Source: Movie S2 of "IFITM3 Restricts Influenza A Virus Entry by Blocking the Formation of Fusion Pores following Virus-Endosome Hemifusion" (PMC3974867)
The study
The authors follow single influenza A virus particles in living cells, and use virus-cell fusion assays, to ask which step of virus entry from endosomes is affected by IFITM3, an interferon-induced antiviral membrane protein.

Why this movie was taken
It shows virus entering a human lung epithelial A549 cell that over-expresses IFITM3; a companion movie shows A549 cells as a comparison. Influenza A/PR/8/34 particles carry two dyes. AlexaFluor-488 (green) marks the viral surface proteins and serves as a reference for tracking and for focus changes. vDiD (red) is packed into the viral membrane at a self-quenching concentration, so it brightens if it spreads into another membrane. The cell itself is not labelled. Virus was bound in the cold and entry was started by warming to 37°C. Confocal imaging, three Z-planes about 2 µm apart, every 7-8 s. Single panel; the clock shows time after warming, from about 26 min 41 s to 1 h 0 min 46 s. Scale bar 10 µm. A white arrowhead is drawn on some frames.

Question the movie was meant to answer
In a cell over-expressing IFITM3, what happens to the red and green signals of individual virus particles over time, and where and when does any change occur?

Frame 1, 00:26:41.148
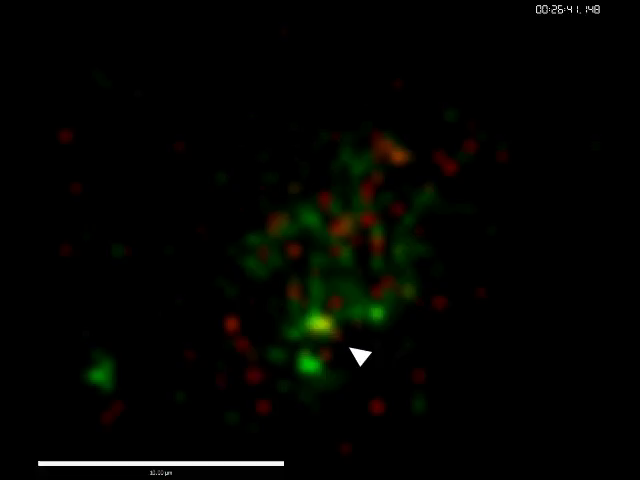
Influenza A virus enters by binding sialic acid through its haemagglutinin, being endocytosed, and travelling into increasingly acidic endosomes. In late endosomes, low pH refolds haemagglutinin, which pulls the viral and endosomal membranes together. The outer lipid leaflets merge first (hemifusion), then a pore opens and releases the viral genome into the cytosol. IFITM3 sits largely in late endosomal and lysosomal membranes, so it could act before lipid merger or between merger and pore opening. vDiD tests the first possibility: if viral lipid flows into the endosomal membrane, its self-quenching is relieved and it brightens, while AlexaFluor-488 on the viral proteins should hold roughly steady. Neither dye reports pore opening.

Almost 27 minutes after warming, virus label is concentrated in a region about 8 µm across, probably the endosome-rich area near the nucleus, though the unlabelled cell hides its landmarks. Many small, dim vDiD specks lack AlexaFluor-488; quenched virus or detector noise could look like this in one view. AlexaFluor-488 also forms a diffuse meshwork, perhaps protein in endosomes or cell autofluorescence. Near the arrowhead, two compact AlexaFluor-488 spots lie about 1.9 µm apart, probably separate virus-containing compartments. The one nearer the cluster's centre also carries vDiD here, while the outer one has little; only change over time can tell whether the first is losing quenching.

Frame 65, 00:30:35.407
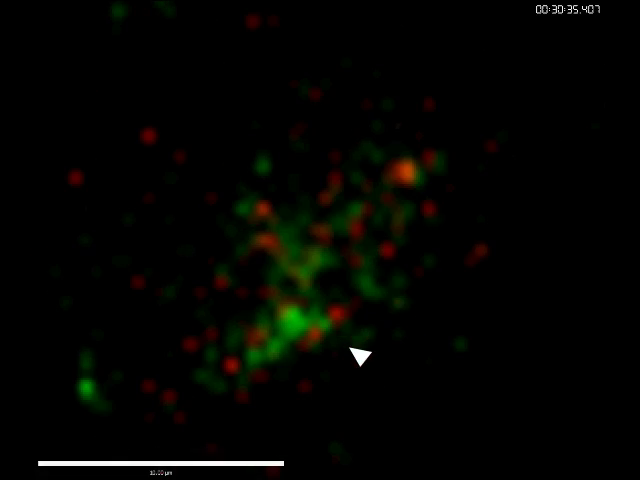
The viruses are still held in the endosome-rich cluster, and none has clearly released its lipid dye into the endosomal membrane over these four minutes. The virus near the arrowhead keeps strong AlexaFluor-488 in almost the same place throughout, so it is a lasting virus-containing compartment. Its vDiD flickers around a low average, still about twice that of the surrounding meshwork, as expected for a virus whose dye is mostly quenched. The early two-dye overlap did not last, so it was not lipid merger. The second AlexaFluor-488 spot about 1.9 µm outward also persists, with even less vDiD. The scattered vDiD specks change almost completely between successive time points, so most are probably detector noise.

At the far end of the cluster, a compartment carrying both dyes persists and its vDiD looks stronger now, a candidate for early dequenching that needs to last. The AlexaFluor-488 meshwork rearranges while staying in the same region, consistent with endosomes jostling locally. The absence of dequenching so far cannot yet be credited to IFITM3, since virus may simply not have fused yet.

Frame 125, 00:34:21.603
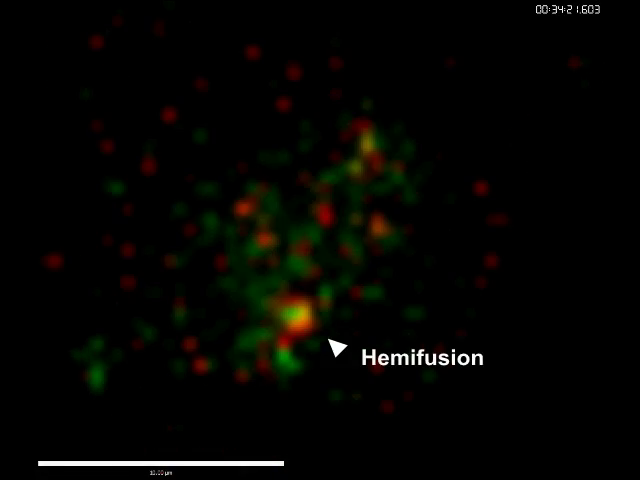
The marked virus now appears to be mixing its lipids with the endosomal membrane, despite the extra IFITM3. Its AlexaFluor-488 spot stays in the same part of the cluster and keeps roughly the same brightness throughout. Its vDiD is weak until about 31 min, comes and goes at a slightly higher level until about 33 min, then climbs, reaching roughly half of the marked increase by 34 min 21 s if it settles soon, and extending around the AlexaFluor-488 core. Viral proteins staying put while the lipid dye brightens and broadens fits dequenching into the surrounding membrane, though the spread is near the resolution limit and the rise must last. The second AlexaFluor-488 spot, about 2 µm away, gains no vDiD, so this is a change in one compartment and not in focus or detection across this part of the cell.

The authors label this hemifusion, but vDiD would also brighten with full fusion, so the dye alone cannot show that the pore stayed shut. If the signal holds, IFITM3 did not prevent lipid merger for this particle, and any block would come later. The far-end signal shifts outward by well over 1 µm near 33 min and returns, with both dyes fluctuating, so it remains unresolved.

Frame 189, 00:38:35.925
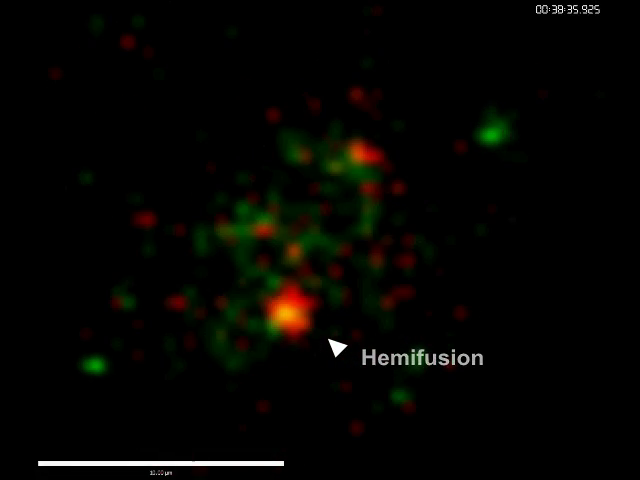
The lipid merger at the marked virus now looks real, because the dequenched vDiD has lasted more than four minutes instead of flickering away. vDiD is present over this endosome throughout and gains on AlexaFluor-488, which stays inside the same spot; a shift in focus should have raised both dyes together. The gain builds over minutes, perhaps because lipid passes through a narrow connection or because several viruses in one endosome merge in turn. The dye then stays put, as expected if it is trapped in the endosome's closed membrane. IFITM3 over-expression therefore did not stop lipid mixing here, though pore opening remains untested.

The far-end compartment ends with stronger vDiD, but its balance of dyes still swings, so a second merger is only possible. Outside the cluster, a few AlexaFluor-488 spots show little vDiD; they may be viruses that remain quenched, perhaps not yet in acidic endosomes, or particles with little lipid dye.

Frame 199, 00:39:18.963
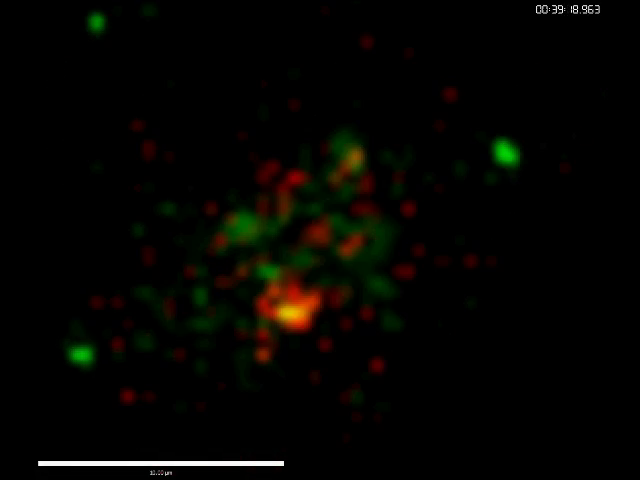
The marked endosome keeps its dequenched viral lipid, so the merged state holds but does not visibly progress over these 43 seconds. vDiD stays strong around a persistent AlexaFluor-488 core. The vDiD outline looks ragged at the end but was compact about 9 s earlier, so this is not evidence of dye spreading further. Lipid retained beside viral protein fits hemifusion, but a virus whose pore has opened could look the same.

The far-end compartment loses the strong vDiD it showed at 38 min 36 s and ends with a weak, mixed signal, which weakens the case for a second merger there.

The virus-like AlexaFluor-488 spots outside the cluster still show no lasting vDiD, so the marked endosome's brightening is not a field-wide effect. Two of them shift by up to about 1 µm in different directions, suggesting local movement rather than stage drift. A third brightens where it was already faint, probably by coming into focus.

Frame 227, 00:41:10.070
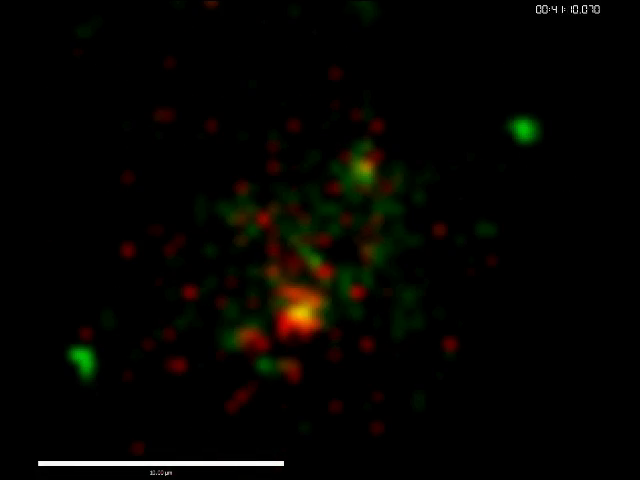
The marked endosome still holds its dequenched viral lipid, now nearly seven minutes after the strong brightening, so the merged state is stable and not visibly advancing. vDiD stays around the AlexaFluor-488 core; its halo shrinks near 40 min 37 s but returns within about 20 s, more like the endosome shifting in focus than dye being lost. Viral lipid and protein staying together fits hemifusion held in one endosome, but also a virus whose pore opened while its envelope proteins remained in the membrane.

The far-end compartment regains vDiD from about 39 min 54 s, so the last note discounted it too strongly. Its dye balance still swings, leaving a second merger unresolved.

Two small mixed-dye spots end about 2 µm from the marked endosome. They could be passing endosomes or vesicles carrying its lipid, but need to persist. Outside the cluster, AlexaFluor-488 spots move or drop out of view without lasting vDiD, so those viruses show no lipid mixing.

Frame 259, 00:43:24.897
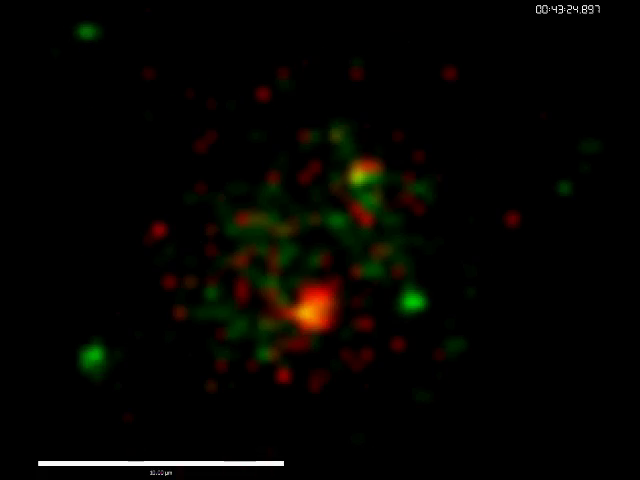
The marked endosome keeps its dequenched viral lipid, now about nine minutes after the strong brightening, so the merged membranes look stable rather than turning over. Its total vDiD has levelled off and does not rise further across these views, so dequenching appears complete. The AlexaFluor-488 core sits toward one side of the lipid signal and looks somewhat weaker at the end, but within its usual fluctuation, so it shows no loss of viral protein and says nothing about pore opening.

The two mixed-dye spots seen nearby at 41 min 10 s do not persist, so they give no evidence that lipid left in vesicles. The far-end compartment carries both dyes in every view, which strengthens it as a real virus-containing endosome and perhaps a second lipid merger, though its balance still fluctuates.

A virus-like AlexaFluor-488 spot at the cluster's edge, faintly visible since about 40 and a half minutes, brightens and becomes compact after 42 min without vDiD. It probably moved into focus, and shows no lipid mixing yet.

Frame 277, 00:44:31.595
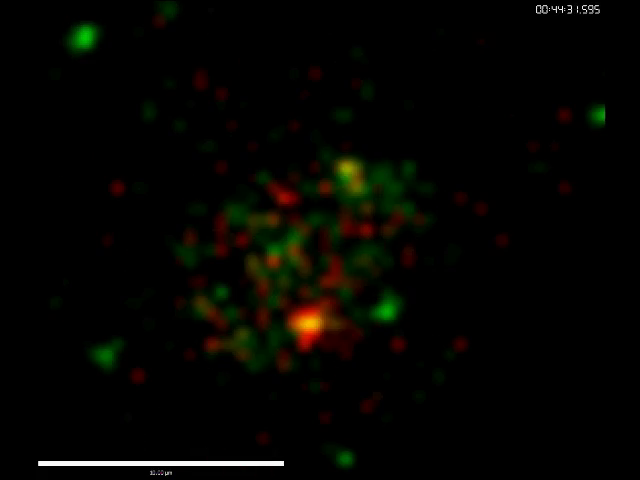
The marked endosome still holds its dequenched viral lipid, about ten minutes after the strong brightening, so the merged state persists without visible progress. AlexaFluor-488 is clear in its core from about 43 min 58 s. The vDiD halo looks smaller at the end, but only in one view, which is too little to claim that lipid is leaving. Viral protein and lipid staying together remains compatible with either hemifusion or an open pore.

The far-end compartment persists with both dyes overlapping, supporting a real virus-containing endosome, but its vDiD rises and falls without a lasting gain, so a second merger stays unproven.

The AlexaFluor-488 spot at the cluster's edge shifts about 1 µm inward while the marked endosome moves less, so this is probably local transport of a virus, perhaps inside an endosome. It gains no lasting vDiD, so it shows no lipid mixing yet.

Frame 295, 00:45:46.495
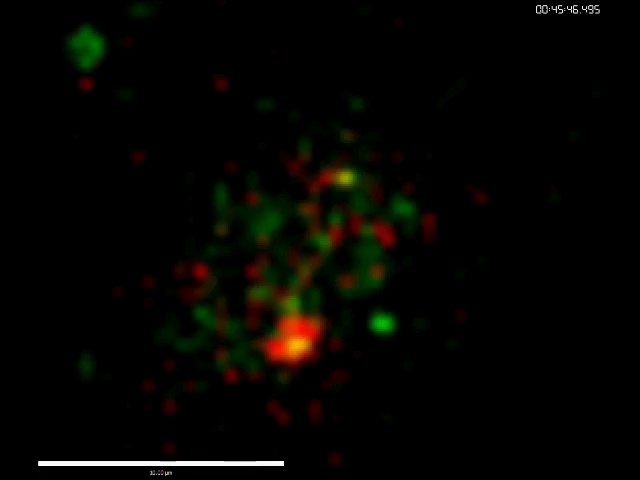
The marked endosome keeps its dequenched viral lipid, more than eleven minutes after the strong brightening, and carries viral lipid and protein together as it moves. vDiD and the AlexaFluor-488 core shift about 0.9 µm away from the cluster's centre, mostly over roughly the last 40 s. The virus at the cluster's edge and two outlying viruses drift about 0.4 µm the same way over the interval, while the far-end compartment moves little. Part of the movement is therefore probably shared, from the cell reshaping or drifting, with the marked compartment perhaps moving somewhat further on its own. The vDiD halo broadens again by 44 min 56 s, so its smaller size in the last note was only fluctuation. The final two-lobed outline appears in one view, so it cannot show dye spreading or the endosome dividing.

The edge virus briefly has vDiD at its flanks near 44 min 48 s, but loses it within 9 s, so it still shows no lipid mixing. The far-end compartment persists, with vDiD rising near 45 min 22 s and then falling, leaving a second merger unproven.

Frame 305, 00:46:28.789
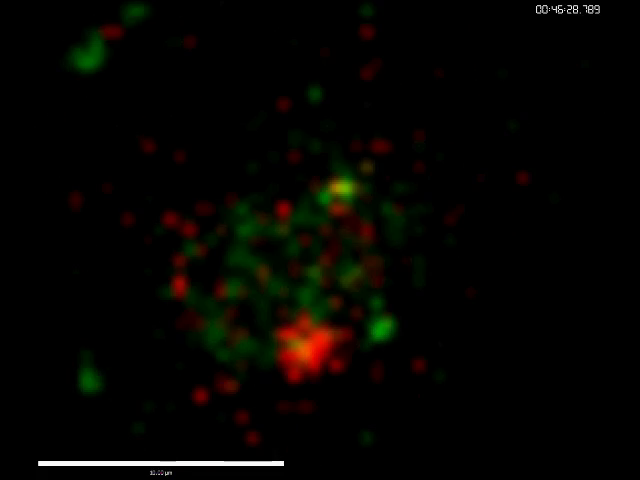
The marked endosome keeps its dequenched viral lipid, now about twelve minutes after the strong brightening, so the merged state persists without a clear next step. Its two-lobed outline did not last, which argues against division. The vDiD patch is about 2.5-3 µm across at the end, wider than a typical single late endosome. Several clustered endosomes may therefore share the signal, though blur and one broad view cannot show new spreading. AlexaFluor-488 in its core is weak in the last two views, but it recovered from a similar dip at 46 min 3 s, so protein loss is not established.

The edge virus overlaps vDiD at 46 min 3 s, but is almost purely AlexaFluor-488 again 9 s later. Lipid mixing should not reverse so quickly, so this was probably chance overlap or noise. The far-end compartment keeps both dyes with a shifting balance, still short of a proven merger. One virus-like AlexaFluor-488 spot outside the cluster brightens from 46 min 12 s without overlapping vDiD, probably by coming into focus, and shows no lipid mixing.

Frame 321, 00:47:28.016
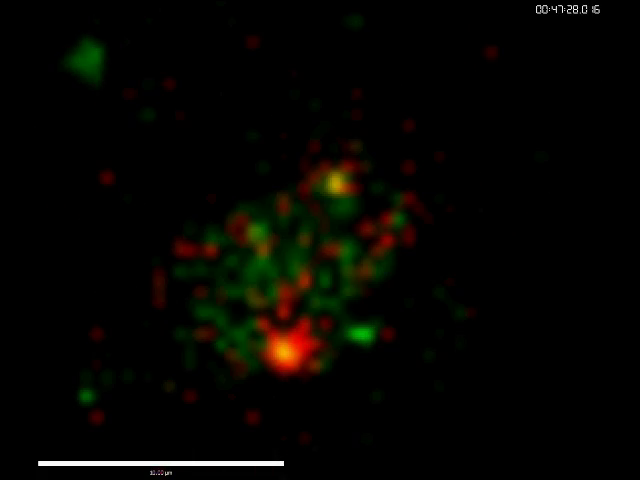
The marked endosome still retains its dequenched viral lipid, about thirteen minutes after the strong brightening, with no further step in entry visible. Its AlexaFluor-488 core is clear again at 46 min 46 s and in the last views, so the earlier dips were not loss of viral protein. The broad vDiD patch contracts to a narrower spot by 47 min 20 s and only partly widens again, which weakens the suggestion that several clustered endosomes share the signal. Lipid and protein remain together, compatible with hemifusion or an open pore.

The marked endosome and edge virus each shift about 0.8 µm in the same direction, while the far-end compartment moves much less. The edge virus shifts early and the endosome later, so these are probably separate local movements. The edge virus gains only passing vDiD at its flank, so shows no lipid mixing.

The far-end compartment nearly vanishes at 46 min 46 s, probably leaving focus, then keeps overlapping dyes for over 30 s. That supports one virus-containing compartment, but without a lasting vDiD gain a second merger remains unproven.

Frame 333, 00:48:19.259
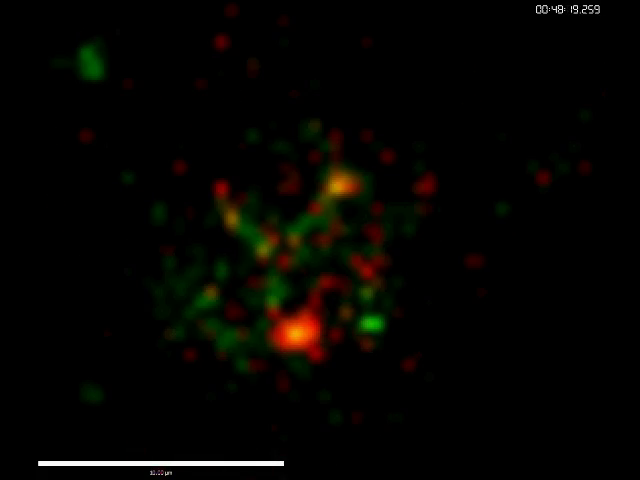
The marked endosome still retains its dequenched viral lipid, almost fourteen minutes after the strong brightening, and carries the merged viral membrane with it as it moves. vDiD and the AlexaFluor-488 core drift together about 0.7-0.9 µm toward the cluster's interior over 51 s, while the far-end compartment barely moves. The virus at the cluster's edge also shifts by about 0.6 µm with the same inward component, after both had earlier moved outward together. This side of the cell is therefore probably reshaping and carrying both, although some separate endosome transport is possible. The movement gives no sign that the fusion pore has opened. The chains of mixed signal across the meshwork appear only at the end, so they do not show lipid spreading between endosomes.

The edge virus dims near 47 min 53 s and recovers, probably through a focus change, and the vDiD beside it at 47 min 36 s does not last, so it still shows no lipid mixing.

The far-end compartment fades around 48 min 2-11 s, then brightens in both dyes with more vDiD. A focus change could explain much of that, leaving a second merger unproven.

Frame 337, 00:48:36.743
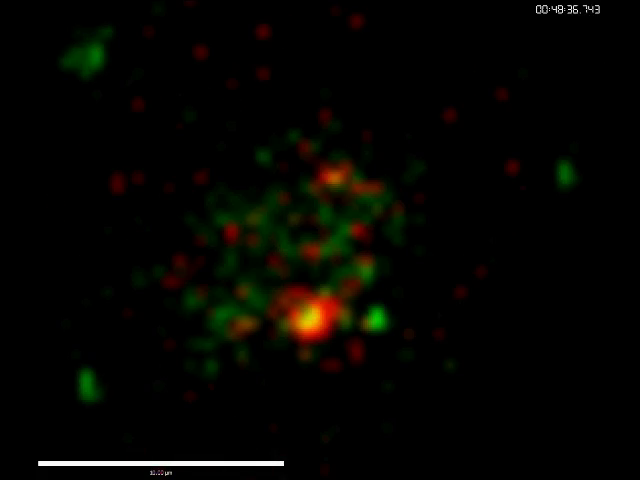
The marked endosome still retains its dequenched viral lipid, about fourteen minutes after the strong brightening, and continues inward with its viral protein. It moves about 0.9 µm, mostly in the first 10 s. The edge virus, far-end compartment and an outlying virus shift roughly 0.3-0.5 µm, partly in a shared direction. The marked and edge viruses have now returned from the outward shift that began near 45 min, which fits cell reshaping or drift carrying them, with local endosome transport adding the rest. The AlexaFluor-488 core is brighter at the end, but outlying viruses also brighten or newly appear, so a focus change is likelier than a change in the virus. Whether the pore opened remains unknown.

The mixed-dye chains across the meshwork are gone by 48 min 29 s, so they give no evidence of lipid passing between endosomes. The far-end compartment dims, then regains vDiD within 8 s, again too variable to prove a second merger. The edge virus and outlying viruses gain no lasting vDiD and show no lipid mixing.

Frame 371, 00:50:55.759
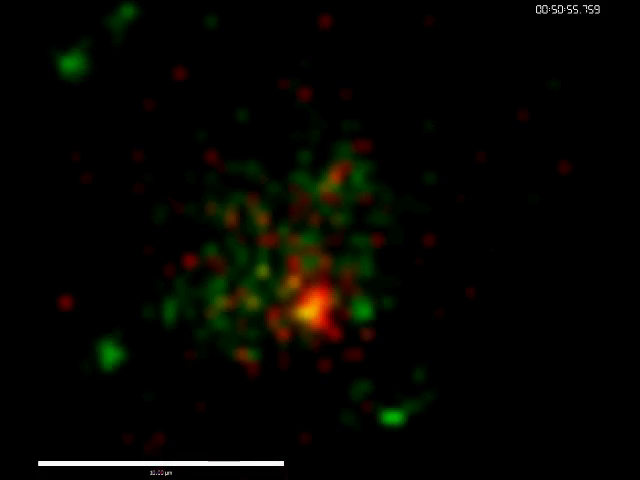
The marked endosome still retains its dequenched viral lipid, more than sixteen minutes after the strong brightening, so the merged state stays stable with no clear next step. At 49 min 46 s its AlexaFluor-488 core sits to one side of a broad vDiD patch, but they largely overlap again by 50 min 31 s. Viral protein and lipid probably occupy parts of one compartment that reshapes or turns; lasting separation is not shown, and the pore's state remains unknown.

The far-end compartment keeps both dyes throughout, and from about 49 and a half minutes its vDiD averages roughly a third above the preceding minutes, while AlexaFluor-488 does not rise with it. A focus change should have raised both, so this could be the start of a second, smaller lipid merger. Single views still swing widely, and the last is weaker and elongated, so the gain must last.

One outlying virus moves about 1.5 µm toward the cluster, mostly after 49 min 46 s, perhaps by inward transport. Another appears outside the cluster by about 49 min 10 s and persists, probably after entering focus. Neither gains vDiD, and the edge virus's brief overlap at 50 min 31 s does not last, so these viruses show no lipid mixing.

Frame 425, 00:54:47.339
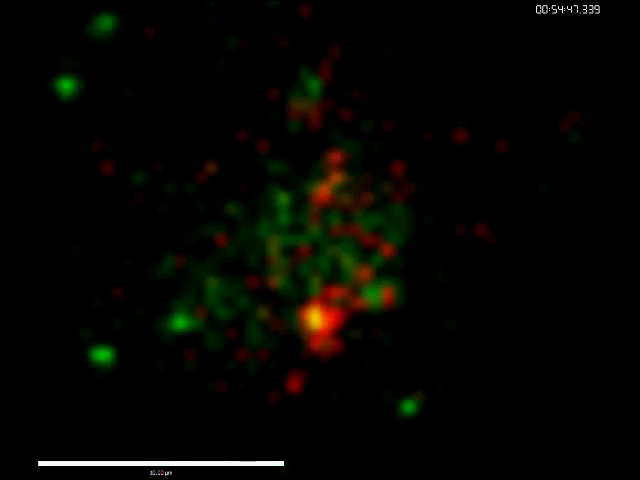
The marked endosome still retains its dequenched viral lipid, about twenty minutes after the strong brightening, with no further entry step visible. vDiD stays concentrated there while its outline changes. The AlexaFluor-488 core weakens relative to vDiD near 52 min 14 s but is clear again by 52 min 51 s, so viral protein has not been lost. Lipid and protein remain together, which leaves the pore's state unknown.

The far-end compartment's higher vDiD has lasted. Averaged over these four minutes it is almost twice its AlexaFluor-488, where the two were about equal from 39 to 48 min. A second lipid merger is now a reasonable reading, although this compartment had no clearly quenched start, its AlexaFluor-488 is also somewhat lower, and single views vary.

A mixed-dye structure appears beyond the far end of the cluster by about 53 min 20 s and approaches by about 2 µm, mostly after 54 min 11 s. It could be a virus-containing endosome moving inward. Its vDiD sits beside AlexaFluor-488 from the first view, but without a quenched baseline this does not prove lipid merger.

The edge virus fades, then reappears slightly displaced with flanking vDiD, which needs to last. Another AlexaFluor-488 spot persists at the cluster's opposite edge without lasting vDiD, as do most outlying viruses.

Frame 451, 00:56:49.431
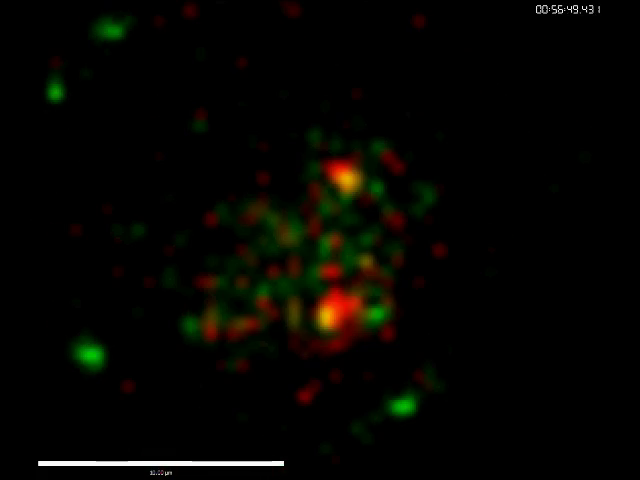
The marked endosome still retains its dequenched viral lipid, more than 22 minutes after the strong brightening, with no further entry step visible. Its vDiD patch shrinks from about 55 and a half minutes and averages about a fifth below its earlier level, with only partial recovery in single views by the end, while the AlexaFluor-488 core persists. The AlexaFluor-488 spots at both edges of the cluster also fade near 56 min 0 s, so part of the compartment may have moved out of focus; loss of some viral lipid would need the dip to last. The vDiD flanking the edge virus was gone by 55 min 33 s, so it still shows no lipid mixing.

The far-end compartment keeps its raised vDiD on average, still clearly above its AlexaFluor-488, and becomes compact and bright in both dyes only at the end. The sustained excess of vDiD supports a second lipid merger more than that final brightening does, since refocusing or clustering would raise both dyes.

The mixed-dye structure approaching the cluster is gone by 55 min 5 s, leaving its proposed inward transport unconfirmed. One outlying virus overlaps vDiD at 56 min 0 s, then loses it, so no outlying virus shows lasting lipid mixing.

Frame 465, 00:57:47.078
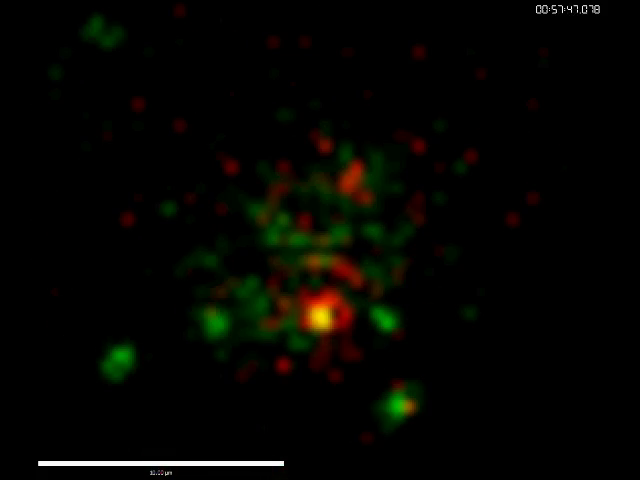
The marked endosome still retains its dequenched viral lipid, more than 23 minutes after the strong brightening, with no further entry step visible. Its vDiD narrows near 57 min 6 s, then broadens, and ends as a partial ring beside and around a bright AlexaFluor-488 core. A ring could be dye in the endosome's limiting membrane with the virus docked at one side, but it appears in one view and is near the resolution limit. On average its vDiD stays below the level before 55 min. The pore's state remains unknown.

The far-end compartment loses its compact brightness within 8 s, but its vDiD stays high, averaging about twice its AlexaFluor-488, which is weak at the end. The final brightening of the last note was therefore a fluctuation on top of a sustained vDiD gain, and a second merger stays plausible.

One outlying virus moves steadily about 1.2 µm toward the cluster while its neighbours move less, suggesting slow inward transport or local cell retraction. It gains no vDiD, and neither does the edge virus. Another outlying virus overlaps a vDiD speck at the end, which must persist to suggest lipid mixing.

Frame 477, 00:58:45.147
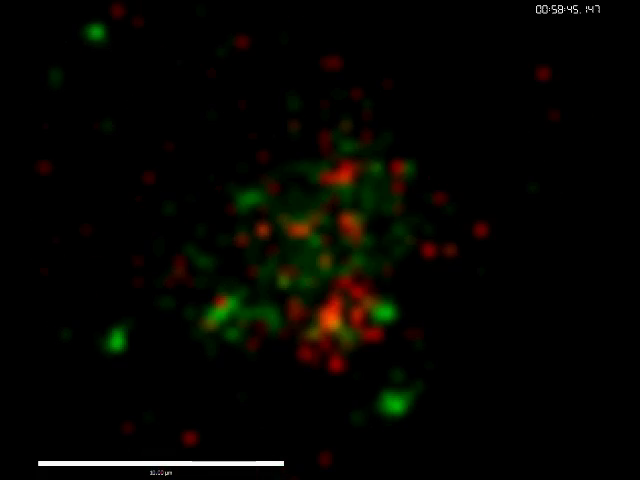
The marked endosome still retains its dequenched viral lipid, more than 24 minutes after the strong brightening, with no further entry step visible. The partial vDiD ring was lost within 10 s, so it does not establish dye lining a docked virus. vDiD then stays concentrated around the AlexaFluor-488 core until 58 min 35 s, but its average is at its lowest since the rise, about a quarter below the level of 51-55 min. In the final view the vDiD breaks into several spots and the core weakens. That could be the endosome reshaping or leaving focus, but similar dips have reversed, so neither fragmentation nor loss of protein or lipid is shown.

The far-end compartment carries clear vDiD in every view for almost a minute, averaging about twice its AlexaFluor-488, which overlaps it to varying degrees. This keeps a second lipid merger plausible, though its vDiD weakens at the end.

The vDiD speck on the outlying virus was gone within 10 s, so it was not lipid mixing. Another outlying virus shifts about 0.9 µm while others move less, suggesting local movement, and remains without lasting vDiD.

